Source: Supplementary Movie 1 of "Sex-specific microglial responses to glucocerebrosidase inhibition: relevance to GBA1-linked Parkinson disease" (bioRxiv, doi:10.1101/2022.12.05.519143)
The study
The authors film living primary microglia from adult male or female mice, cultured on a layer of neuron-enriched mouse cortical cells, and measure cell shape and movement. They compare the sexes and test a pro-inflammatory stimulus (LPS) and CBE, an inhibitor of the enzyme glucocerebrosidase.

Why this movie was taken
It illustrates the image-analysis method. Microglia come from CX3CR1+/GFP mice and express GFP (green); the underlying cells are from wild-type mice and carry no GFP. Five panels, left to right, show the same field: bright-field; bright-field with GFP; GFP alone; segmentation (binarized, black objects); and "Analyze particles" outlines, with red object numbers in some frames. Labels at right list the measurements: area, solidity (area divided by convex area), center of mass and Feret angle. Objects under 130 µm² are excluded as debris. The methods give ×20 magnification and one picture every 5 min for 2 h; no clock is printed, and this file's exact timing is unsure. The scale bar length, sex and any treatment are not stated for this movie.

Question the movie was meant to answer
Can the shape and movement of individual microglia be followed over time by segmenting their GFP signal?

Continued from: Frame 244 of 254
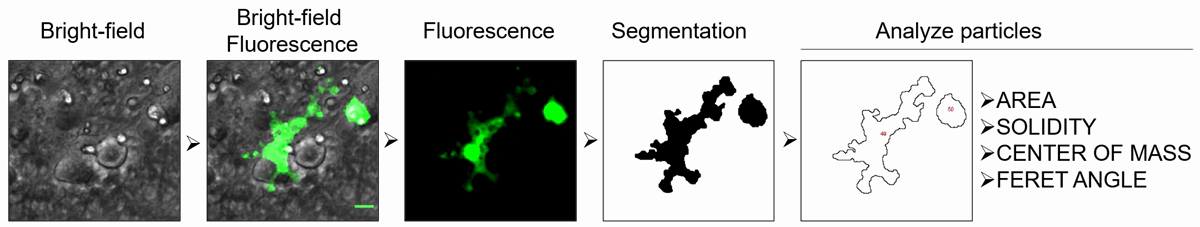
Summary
Microglia probe their surroundings by assembling actin at some process tips while withdrawing others. Here CX3CR1-driven GFP shows one branched microglia doing this continuously and, early on, moving its cell body. The file holds 25 distinct pictures, numbered as pairs 1 to 25, so it probably spans 2 h at 5 min per picture.

In about the first 20 min (frames 1 to 42) the brightest region, probably the soma, slid about one scale-bar length toward the base of the long process. GFP-dark spots and a refractile granule moved with it. It then nearly stopped, drifting less than half a bar more by the end, and the rear beside the rounded GFP-negative cell withdrew later. By frame 52 (about 25 min) the reach was split among several thin branches. By frame 113 (about 55 min) an arm extended toward the compact microglia. Around frame 183 (about 90 min) processes spread around the body, and by frame 244 (about 120 min) that arm was the main reach and the original long process a blunt shoulder. The long axis ended turned by roughly 55°. The compact microglia changed contour, briefly spreading lobes (frames 123 and 163), without lasting branches or travel. Gains beside losses suggest recycled cytoplasm, but transport was not measured.

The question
Partly, with a clear yes for outer shape. Both microglia were outlined separately throughout, and the outlines followed real branch turnover (frames 1, 52, 113, 183 and 244). Measured from the masks, solidity stays at 0.44 to 0.57 for the branched cell and 0.88 to 0.96 for the compact one. It separates the two well but barely registers individual branch changes.

Movement is captured less well. Between frames 32 and 42 the soma moved slightly toward the long process while the outline's center of mass moved the other way as terminal lobes withdrew. The long axis can swing by more than 70° in one picture when a different branch becomes the longest (frames 62 to 72 and 82 to 92), so a Feret rotation need not mean that the body turned. Thresholding thickened faint necks, joined lobes across a gap (frame 183) and nearly cut off a process (frame 163). The field edge clipped the compact cell in frame 163, and object numbers do not preserve cell identity.

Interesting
First, the body moved and then rested while the branches never stopped. In brain tissue microglial cell bodies are described as stationary while processes move (PMC12157663), so culture may release this step. One event in one cell gives moderate confidence that it happened and none about its cause. Tracking a nuclear label separately from the outline would test it.

Second, the side of the long process protruded three times (frames 92 to 143) across a refractile, GFP-negative object that shifted and changed shape. Debris or a dying cell could attract protrusion there, or the site could be intrinsically active. Confidence is low to moderate, because overlap is not proven contact. Faster imaging with membrane and phosphatidylserine labels could separate these.

Third, the arm approached the compact microglia several times without visible contact, then passed alongside it (frame 244). This could be chance or avoidance: neighbouring microglia in tissue keep non-overlapping processes and are hypothesized to repel each other, and in mixed glial culture their contacts are mostly brief (PMC12157663). Confidence is low, because thin contacts may be too dim to see. Comparing many approaches with randomized directions, using three-dimensional membrane imaging, would test it. Why the neighbour is so compact, whether reactive, poorly attached or unhealthy, is also unknown; viability and activation markers would help.

